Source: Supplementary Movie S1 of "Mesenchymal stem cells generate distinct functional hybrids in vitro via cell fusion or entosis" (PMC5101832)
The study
The authors co-culture mouse embryonic stem cells (ESCs) with mouse mesenchymal stem cells (MSCs), isolate cells carrying both parental labels by FACS, and examine how the two cell types interact and what becomes of the double-labelled cells.

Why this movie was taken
It is part of the basic description of the sorted eGFP+/mRFP+ cells. ESCs express the histone H2B-mRFP (red) and MSCs express H2B-eGFP (green), so each colour marks histone made from one parent's construct. No drug or knock-down is mentioned. Panels, left to right, appear to be: DIC with fluorescence overlaid, merged fluorescence, H2B-eGFP alone, H2B-mRFP alone. Images every 5 min; printed clock runs from 04:00 to 09:30 (hours:minutes); its zero point is not stated. Scale not given.

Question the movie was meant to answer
In a cell carrying both labels, how are the two partners arranged, and how are the two histone labels distributed over time?

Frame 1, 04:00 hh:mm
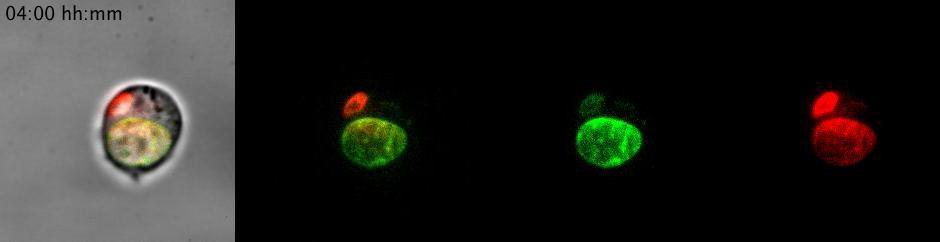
The subject is a single rounded, probably loosely attached cell from the double-labelled fraction, made from a mouse MSC and a mouse ESC. Each parent tags its chromatin with its own H2B. Most H2B sits in nucleosomes, yet some exchanges over hours: in HeLa nuclei about a third of bleached H2B-eGFP signal recovers in 90 min (PMC3049323). Loose or newly made histone can be imported from the cytoplasm into any nucleus sharing it. The experiment therefore asks whether the partners have fused, or whether one sits inside or against the other, and whether H2B passes between them.

At 04:00 one cell outline encloses two separate chromatin bodies. The large oval nucleus is rich in H2B-eGFP, so it is probably the MSC's, and its brighter patches and dark gaps suggest heterochromatin and nucleoli in an intact interphase nucleus. It also carries clear H2B-mRFP across its area. The small body beside it, about a fifth as large in outline, is intensely mRFP-positive with weak eGFP, as expected for ESC chromatin. Its dimmer centre suggests a nucleolus, so it is probably a small organised nucleus.

Mixing is thus already under way, or complete, and strongly unequal. A shared cytoplasm after fusion explains it best: in the same study's film of engulfed ESCs, each nucleus shows only about 3% of its partner's label, against a quarter or more here. Imaging settings may differ, and overlap in depth could contribute.

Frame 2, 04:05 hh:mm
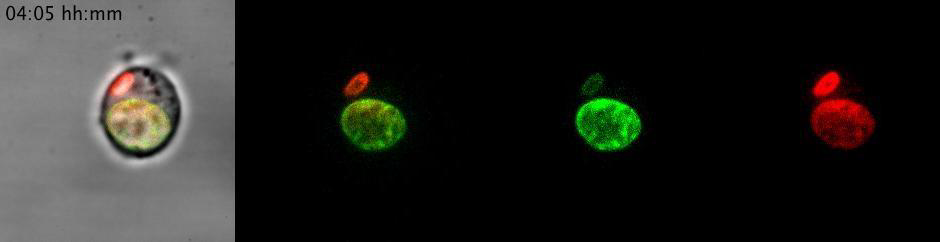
The two chromatin bodies travel together as the whole cell shifts by a fraction of its diameter, keeping nearly the same spacing inside one outline. This supports both being carried by a single cell, although a firmly attached or engulfed partner would move the same way. The small tail at the cell's base is gone and the outline is rounder, probably because a weakly anchored cell pulled in a protrusion, or simply rolled.

The large nucleus keeps its smooth edge and its eGFP-rich rim and patches, turned slightly, so its chromatin remains in interphase organisation, with no sign of condensing for mitosis. The small nucleus stays compact and mRFP-rich, and its weak eGFP now follows the same oval shape, with a dimmer centre in both labels. That fits some H2B-eGFP lying in this chromatin around a nucleolus. The faint haze beside it has mostly faded, which a change of focal plane could explain. No net histone transfer is evident, as expected over five minutes.

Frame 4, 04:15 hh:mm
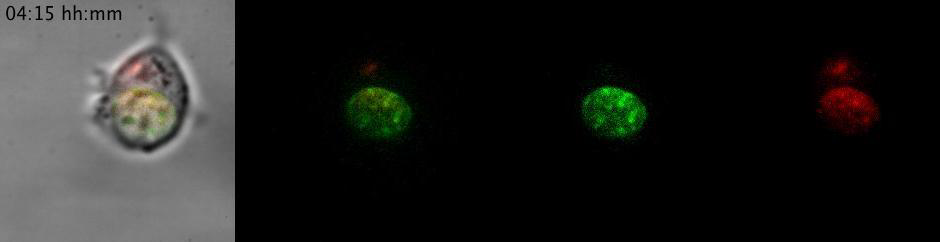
The cell has switched from rounded to actively deforming. Its outline held until 04:10, then by 04:15 drew into a point beside the small chromatin body and pushed out irregular blebs or short protrusions on the flank. Such fast change probably reflects actomyosin contraction and local membrane release, as a loosely held cell begins to probe or re-spread. Both chromatin bodies stay within the distorting outline, so they still behave as cargo of one cell.

The small body turns slightly, then within five minutes loses most of its mRFP signal and its crisp edge. Nucleosomal H2B is unlikely to leave that fast, and the large nucleus gains no mRFP; it dims too. The body has most likely tilted or moved out of focus as the cell deformed, though chromatin breakdown cannot be excluded until it reappears. The large nucleus keeps its eGFP-rich patches and smooth edge, still in interphase.

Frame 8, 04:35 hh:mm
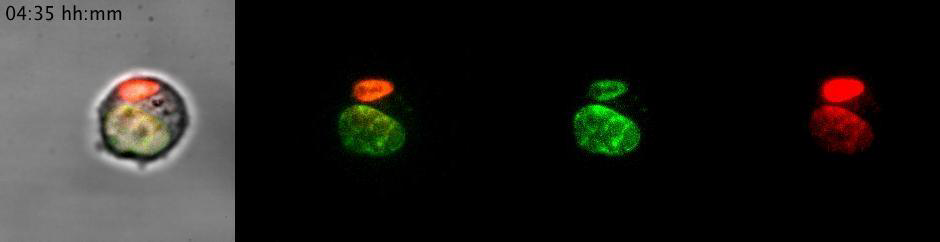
The cell's probing was brief. Fine extensions on opposite flanks at 04:20 are mostly withdrawn by 04:25, and the cell rounds up again by 04:35, probably because cortical tension outweighs weak adhesion.

The small mRFP-rich nucleus begins to reappear at 04:20, is crisp by 04:25, then turns and presents a broader face, nearly twice its outline area at 04:00. This rules against the chromatin breakdown left open at 04:15: its DNA was probably tilted or out of focus. Orientation probably explains the larger face, though some swelling would look the same. The eGFP returns with it, and by 04:35 both labels form a brighter rim around a dimmer centre. That supports a small nucleus with peripheral chromatin around a nucleolus, and favours real H2B-eGFP in that chromatin.

The two nuclei rotate partly independently, and a dark gap persists, so their chromatin has not merged. The large nucleus carries more mRFP on the side facing its partner; glare from the bright neighbour could produce this, so it is not evidence of directed transfer. Its overall mRFP has fallen more than its eGFP since 04:05, so it is gaining none on balance.

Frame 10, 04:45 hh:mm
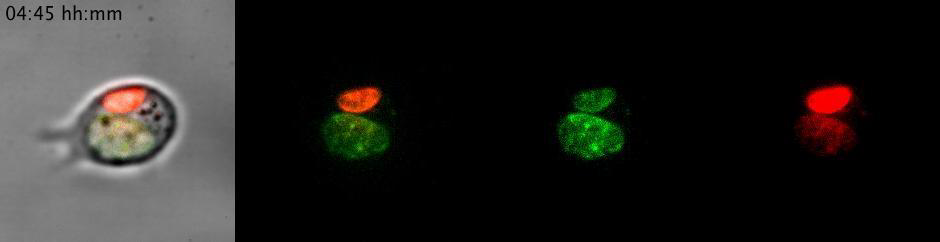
The cell begins another extension, and this one persists and lengthens. A process emerges from the flank beside the large nucleus by 04:40, and by 04:45 it is longer, with a second, shorter branch at its base. The cell body tapers and shifts toward it, carrying both nuclei. Actin-driven protrusion with some substrate grip is probable, but a retracting tether would look similar.

The small nucleus tilts and, at 04:40, shows a dark, eGFP-poor hole near one end, possibly a nucleolus, which fits an organised nucleus. By 04:45 both nuclei lose eGFP edge contrast together, so a shift in focus is likelier than chromatin reorganisation. They now look closer, but each keeps its own outline.

The large nucleus has an mRFP patch on the side away from its partner, roughly matching an eGFP-rich patch at 04:40. Glare cannot easily explain that, so some H2B-mRFP is probably in its chromatin. Its mRFP then drops more steeply than its eGFP, whereas a fixed fraction of eGFP bleeding through would fall in step. No net transfer is evident.

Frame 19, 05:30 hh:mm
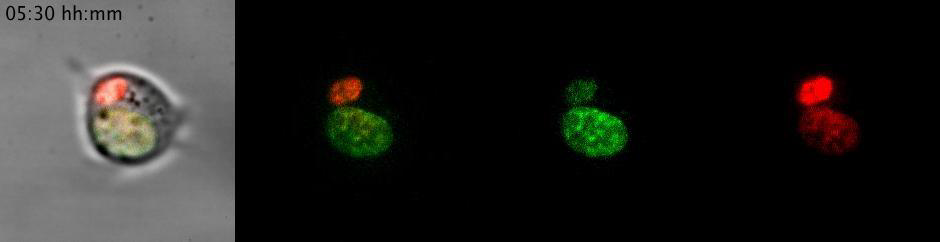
The cell keeps probing without gaining stable polarity or spreading. The extension I called persistent at 04:45 was gone by 04:50, replaced by processes on the opposite flank. At 04:55 the cell was drawn into a triangle between a long, branched process beside the large nucleus and a knob-tipped one beyond the small nucleus, but by 05:00 those had largely withdrawn. Other processes followed, including opposed pairs at 05:05 and 05:20. The nuclei and granular cytoplasm sway by only some 20 to 25 degrees, so the protrusions are relocating rather than the cell simply rolling. Weak adhesions probably fail before one front can win.

The small nucleus halves in outline and dims in both H2B labels at 04:55, when the cell is stretched, then partly recovers, consistent with tilt or focus rather than histone loss. At 05:30 its mRFP shows darker internal gaps, perhaps nucleoli or a fold, supporting an organised nucleus.

The large nucleus keeps most of its mRFP when its partner dims, which weakens the glare explanation. Its mRFP has dark gaps, as chromatin-bound H2B-mRFP would, although some eGFP bleed-through could look similar. The nuclei remain separate, with no clear net transfer.

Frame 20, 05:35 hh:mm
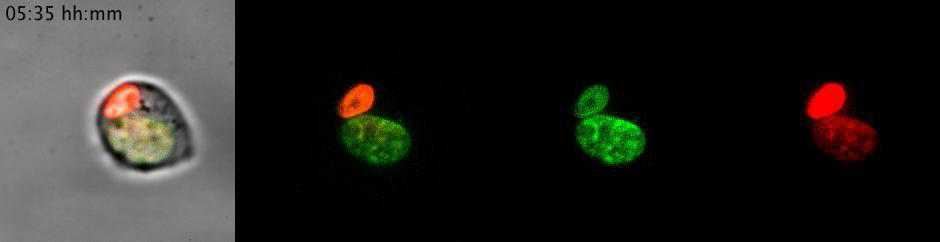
The cell has pulled its fine processes back in and rounded up again, with only a blunt corner left on the flank beside the large nucleus. This continues the failed probing, probably because cortical tension retracts weakly attached protrusions.

The small, presumably ESC-derived nucleus turns to present a fuller, smooth oval. Both labels form a rim around a dim centre, consistent with a large nucleolus or central chromatin-poor region enclosed by peripheral chromatin. Its mRFP rises by half in five minutes and its eGFP rises with it, so the label ratio is unchanged: a gain this fast and this parallel fits reorientation or better focus rather than new histone.

The large nucleus brightens only slightly as its partner does, by about 15% in both labels, which again points to focus and argues against glare as the main source of its mRFP. It keeps its eGFP-rich patches and dark gaps, so it remains in interphase. The nuclei now appear to touch, yet each keeps its own outline and label ratio: contact or overlap in depth, without visible chromatin mixing.

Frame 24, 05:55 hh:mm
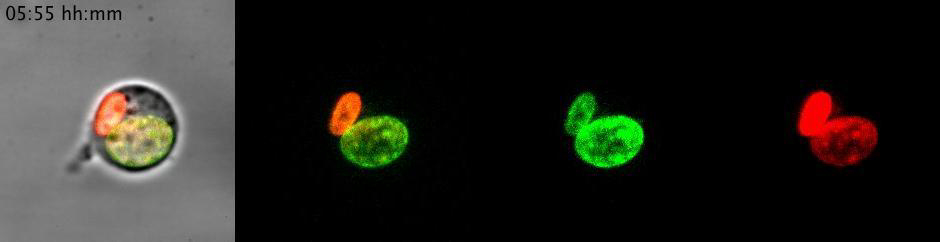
The cell has now rounded into a near-sphere, and its probing is reduced to thin processes that do not pull on the body. One shows faintly beyond the small nucleus at 05:45. By 05:50 a pointed one stands on a different flank, and by 05:55 it is shorter and crumpled, probably retracting. Cortical tension evidently holds the body round against such weak grip.

Both nuclei turn the same way through a modest angle, so they are probably carried by rotation of the cell or its contents. The process shifts much further, so it is either new or moves independently. The small nucleus presents a narrower profile and lies closer against its partner, but both outlines persist.

The large nucleus brightens in both H2B labels, so focus or orientation is likelier than mRFP import. Its mRFP foci, probably chromocentres, persist far from the contact and look mRFP-enriched relative to the surrounding chromatin. That favours real H2B-mRFP there over simple bleed-through, unless eGFP is saturated.

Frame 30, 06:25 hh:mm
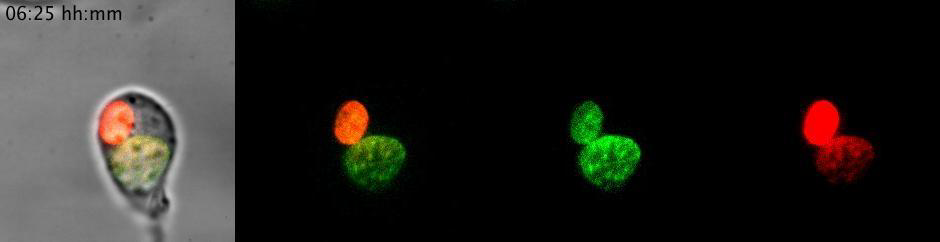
For some 25 minutes the cell stays near-spherical. A brief pair of processes at 06:05 leaves only a small stub, seen at 06:10 and again at 06:20 beside the large nucleus. Between 06:20 and 06:25 the cell abruptly becomes a teardrop. A tail extends from that same end, and the cell body lengthens and shifts toward it. That suggests repeated probing at one site has at last gripped and is pulling, unlike the thin processes at 05:55 that left the body round, though earlier extensions also failed.

The large nucleus changes shape with the cell: its broad oval becomes shorter across and tapers toward the tail. Squeezing by the narrowing cell or cytoskeletal pull could do this. Its tail-side edge blurs and both H2B labels dim, so part has probably tilted out of focus.

The small nucleus presents a rounder face and its eGFP rim evens out, probably through reorientation. The nuclei still touch only narrowly as the cell strains, so they remain separate. The large nucleus's main eGFP and mRFP patches stayed put until the deformation, showing stable interphase chromatin. Where mRFP brightness is equal, the small nucleus's eGFP share is only slightly higher than around 05:00, so any transfer is slow.

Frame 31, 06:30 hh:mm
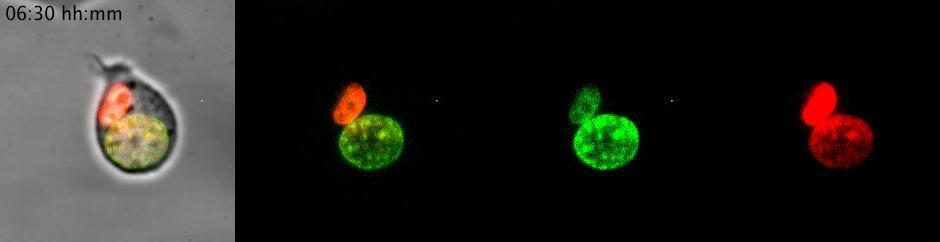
The cell reverses its pull within five minutes. The tail beside the large nucleus is gone, and a short, ragged process now stands at the opposite end, beyond the small nucleus, with the body tapering toward it. Both nuclei keep their order along the cell, so it has not flipped over; one protrusion withdrew and another formed. The grip suggested at 06:25 was therefore brief, probably lost as contractile tension overcame weak adhesion.

The large nucleus regains a broad, smooth oval as the tail disappears. That fits elastic recovery from squeezing, but its sharper edge and simultaneous gain in both H2B labels show that refocusing or tilt contributed. Its mRFP gain is therefore not evidence of import. A distinct mRFP focus far from the contact matches an eGFP-rich patch, probably a chromocentre.

The small nucleus becomes narrower and dimmer in eGFP, with a dark, nucleolus-like centre, probably from turning or compression in the tapered end. The nuclei still meet narrowly, without visible merging.

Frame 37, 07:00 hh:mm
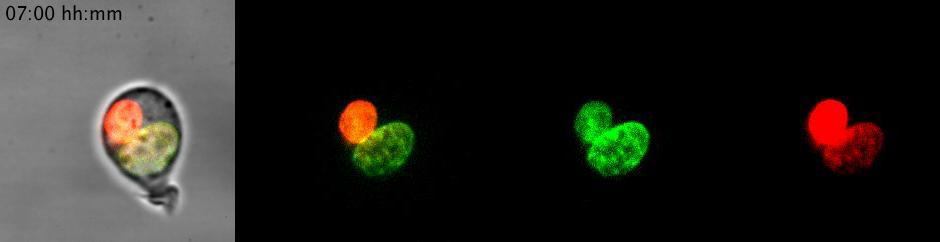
The cell repeats its cycle of failed probing. The process beyond the small nucleus is gone by 06:35, and the cell stays nearly round for about 20 minutes with only thin, short-lived extensions. By 07:00 a ragged tail stands at the opposite end, beside the large nucleus, and the body tapers into it. It was absent as a thick process at 06:55, so the pull is new, and its grip is untested.

The slower change is in the nuclei. From 06:45 the large nucleus turns and becomes bean-shaped, its shallow hollow facing the small nucleus, which presents a rounder face. They probably nest closer in the rounded cell, perhaps with mutual indentation, though overlap in depth would look similar. Both outlines remain, so fusion of the nuclei is not shown.

At 07:00 the large nucleus dims in both labels, mRFP more obviously, while its partner stays bright. Tilt or defocus probably explains this. Stronger mRFP at the contact could be overlap or glare, so it does not show transfer.

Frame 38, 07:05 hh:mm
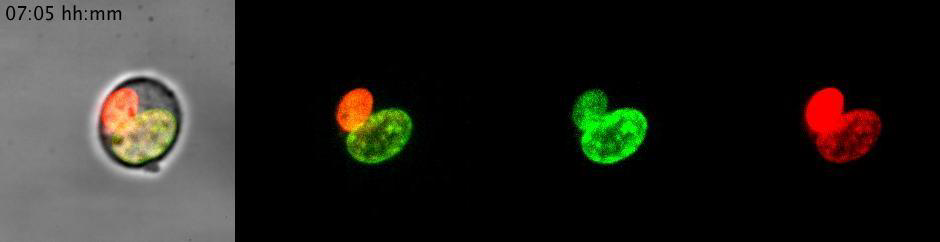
The cell loses this pull too: within five minutes the thick tail beside the large nucleus shrinks to a small stub at the same place, and the cell body springs back to nearly round. The grip left untested at 07:00 therefore did not hold, probably because cortical tension again overcame weak adhesion.

The large nucleus recovers with the cell. Its blurred tail-side edge becomes a smooth, fuller oval, and H2B-eGFP and H2B-mRFP brighten together, repeating the 06:25 to 06:30 sequence. This supports tilt or defocus during pulling, perhaps with some squeezing, as the cause of the dimming at 07:00, and makes rapid histone import an unlikely reason for the mRFP gain. Discrete mRFP foci far from the contact reappear, so they survived the deformation.

The small nucleus turns to a narrower profile and dims in eGFP, while its mRFP stays saturated. The nuclei press together or overlap in depth, but their different label ratios still separate them, with no visible chromatin mixing.

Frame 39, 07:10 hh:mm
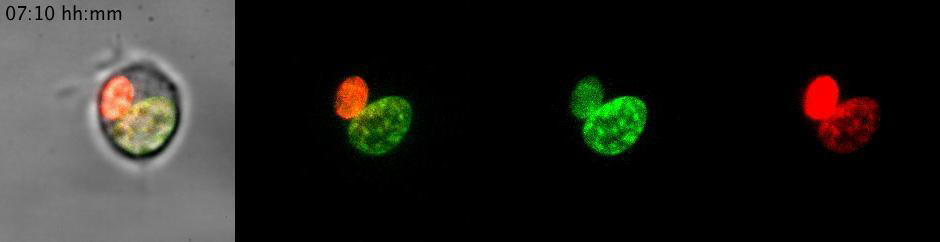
The two nuclei ease apart as the cell stays nearly round, so the close nesting seen since 06:45 is at least partly reversible. The large nucleus turns and looks slightly rounder, and the notch between them deepens to shorten their contact by about a quarter. Rotation of two separate nuclei, reducing their overlap in depth, would explain this better than progressive nuclear fusion.

Both nuclei dim in both labels within these five minutes, and the large one loses mRFP most, by over a third against a fifth of its eGFP. Nucleosomal H2B should not leave this fast, so a different optical section is likeliest. Loss of glare is a poor explanation, because the small nucleus, its only bright neighbour, loses just a tenth of its mRFP. Discrete mRFP foci remain in the large nucleus away from the contact, favouring some real H2B-mRFP in this chromatin.

The stub beside the large nucleus is gone, and faint, thin processes now reach out beyond the small nucleus without drawing the body after them: probing resumes with little traction.

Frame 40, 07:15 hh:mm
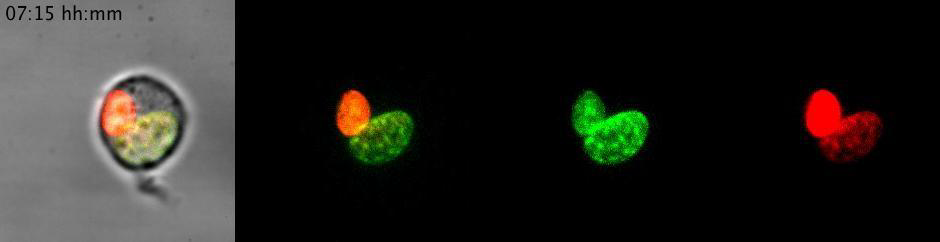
The cell switches its probing to another flank. The faint processes beyond the small nucleus are gone, and a single bent process now stands beside the large nucleus, near where the stub withdrew at 07:05. The body stays round, but it and both nuclei move a short way toward this process. Weak traction is possible, though drift of a loosely held cell would look the same.

The large nucleus flattens again into a bean shape, with its hollow toward its partner, so the rounder form at 07:10 was temporary. Turning or mild compression inside the rounded cell could produce this. The small nucleus presents a slightly fuller oval, and its eGFP brightens with patchy internal structure, again probably from reorientation or focus.

Several mRFP foci in the large nucleus keep roughly their relative positions through this shape change, as chromatin-bound H2B should. The nuclei still touch with distinct label ratios, so neither merging nor net transfer is evident.

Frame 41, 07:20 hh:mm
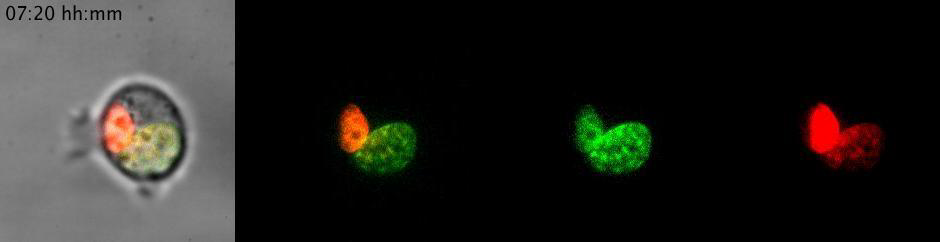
The cell moves its probing again, to the flank beside the small nucleus, where two or more ragged processes now stand. The bent process beside the large nucleus shrinks to a stub, while the cell body and both nuclei move further toward it and the cell edge tapers there. A shortening, still-attached process could be drawing the body along, which slightly favours the weak traction suggested at 07:15, but drift remains possible.

The small nucleus becomes narrower, with a pointed far end, and the pair turns about ten degrees. It dims in both labels around a dark gap, probably a nucleolus, so tilting or mild squeezing is likelier than loss of either histone. The large nucleus becomes less elongated again, showing that its flattened bean shape is reversible, though a shallow notch remains at the contact.

Dark gaps, probably nucleoli, now stand out in the large nucleus's mRFP, with foci beside them. This patterning fits H2B-mRFP in its chromatin better than diffuse glare, though bleed-through could contribute. The nuclei still touch without visible merging.

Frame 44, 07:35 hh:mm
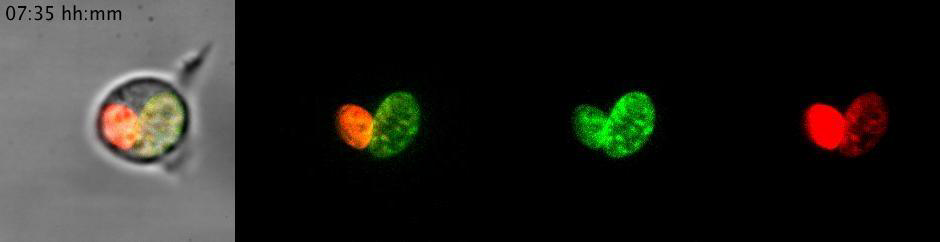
The nuclear pair makes its clearest turn so far: the small nucleus swings about 30 degrees round the large one in 15 minutes, and the large nucleus turns the same way to stand more upright. The granular cytoplasm moves with them, so the cell is either rolling or rotating its contents.

Meanwhile the cell swaps its pull from side to side, and neither side holds. By 07:25 the processes beyond the small nucleus are withdrawn and the body is round, with only faint extensions beside the large nucleus. At 07:30 a ragged pair stands beyond the small nucleus again and the body tapers toward it. By 07:35 that too has gone, and a long pointed process extends from the opposite flank without yet deforming the body. Brief, competing grips against cortical tension would produce this.

The small nucleus is fuller at 07:25 and 07:35 but narrows at 07:30 with the taper, as at 06:30. This repeated coupling suggests that the pull squeezes or tilts it.

The large nucleus keeps its foci and dark gaps in both labels. The eGFP-rich band at the contact continues along its free edge, so peripheral heterochromatin probably contributes alongside any overlap. Both nuclei keep separate outlines.

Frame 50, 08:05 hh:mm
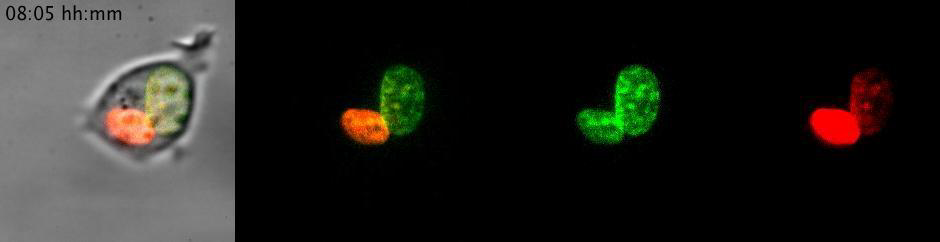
The cell stays round through another bout of failed probing, then is stretched from more than one point. The long process at 07:35 is gone by 07:40, and short ones on other flanks also disappear, leaving the body round at 07:50. By 08:00 two pointed corners flatten the flank beside the large nucleus. By 08:05 the body is drawn out between a process there and a tapered corner near the small nucleus. Simultaneous grips opposing each other would explain this, though whether they hold is untested.

The nuclei keep turning the same way while the cell is round, and the turn quickens as it stretches, leaving them in an L that meets near the small nucleus's end. The stretch therefore did not start the swing. The broad eGFP-bright contact patch of 07:40 to 08:00 shrinks to a narrow band, so much of it was probably overlap in depth. The remaining band continues along the large nucleus's free edge, fitting peripheral heterochromatin.

The large nucleus dims in mRFP and somewhat in eGFP, as in earlier pulls, but keeps its foci. In the small nucleus, eGFP relative to mRFP is now about a third higher than at 04:00, compared where mRFP is equally bright. Slow H2B-eGFP import would do this, but the large nucleus's mRFP share has fallen too, so fading of mRFP could also. The nuclei remain separate.

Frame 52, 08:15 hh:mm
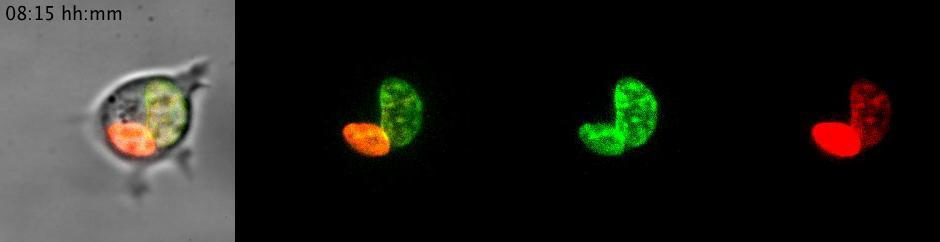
The cell loses both opposing pulls within five minutes. By 08:10 the process beside the large nucleus and the tapered corner near the small one are gone, and the body is nearly round, so the grips left untested at 08:05 did not hold. By 08:15 a branched process stands beside the large nucleus again, close to the earlier site, with two more beyond the nuclear contact. Reuse of a residual adhesion site is possible, as is chance.

The L arrangement of the nuclei survives the rounding, so stretching is not needed to maintain it. Granular cytoplasm occupies the hollow of the L while both nuclei lie near the cortex. The large nucleus becomes half-moon-shaped, curved along the cell edge and flatter toward the cytoplasm, probably through mild confinement or tilt.

Its mRFP foci persist, and its mRFP-rich inner edge extends beyond the contact, matching eGFP. This fits peripheral chromatin carrying both labels, though bleed-through could contribute. The nuclei remain separate, without clear net transfer.

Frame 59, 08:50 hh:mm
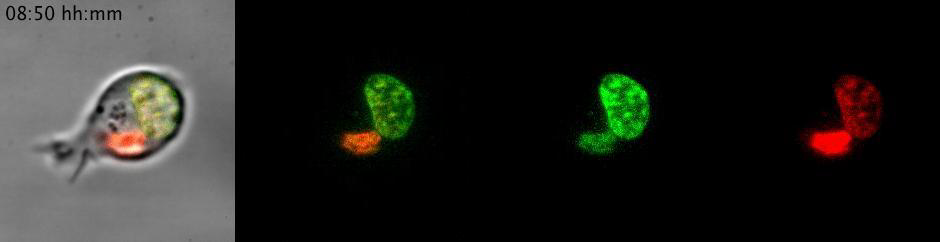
The cell now probes mostly along one axis, between the flank beside the large nucleus and the opposite end, near the granular cytoplasm and small nucleus. The branched process at 08:15 is gone by 08:20, but processes stand at about the same flank at 08:30 and 08:45, each time withdrawing within ten minutes. By 08:50 a thick, branched tail draws the opposite end into a taper. This recurrence strengthens the case for residual adhesion sites or a weak polarity axis, although neither end holds.

Each nucleus responds to pulls on its own side. The large one dims in both labels at 08:45 and recovers by 08:50, just as the small one, near the new tail, becomes smaller, ragged and dimmer in both labels by a similar fraction. Tilt, defocus or squeezing explains this better than histone loss. Because the large nucleus gains mRFP while its partner shrinks, glare is unlikely to be its main source.

The small nucleus's eGFP share is now roughly half as high again as at 04:00, whether it is bright or dim, so its eGFP is not a fixed spill of mRFP. The L arrangement persists, but the contact narrows nearly to a point. The nuclei remain distinct, without visible merging.

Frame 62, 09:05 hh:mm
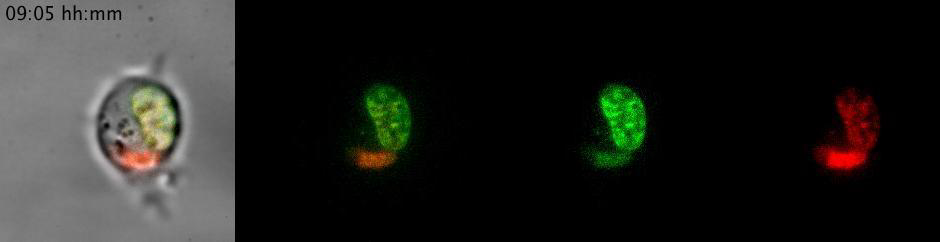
The cell loses the tail of 08:50 within five minutes, leaving only a blunt corner, and its probing shifts. Processes reappear beyond the large nucleus at 08:55, and by 09:00 a corner there opposes a new process beneath the small nucleus. By 09:05 the body is round and the lower process is crumpled. Repeated use of the large nucleus's flank fits the weak axis, but the opposite end has moved, so the cell holds no fixed polarity.

The small nucleus first lengthens into the blunt corner, with a fainter end, then becomes thin and dim in both H2B labels at 09:00 before its mRFP partly recovers. Elastic shape change plus tilt or defocus is likelier than histone loss.

The large nucleus narrows into a bean curved around the granular cytoplasm. It keeps its mRFP foci and nucleolus-like gaps while its partner dims, again arguing against glare as the main source. Both nuclei remain separate, without clear net transfer.

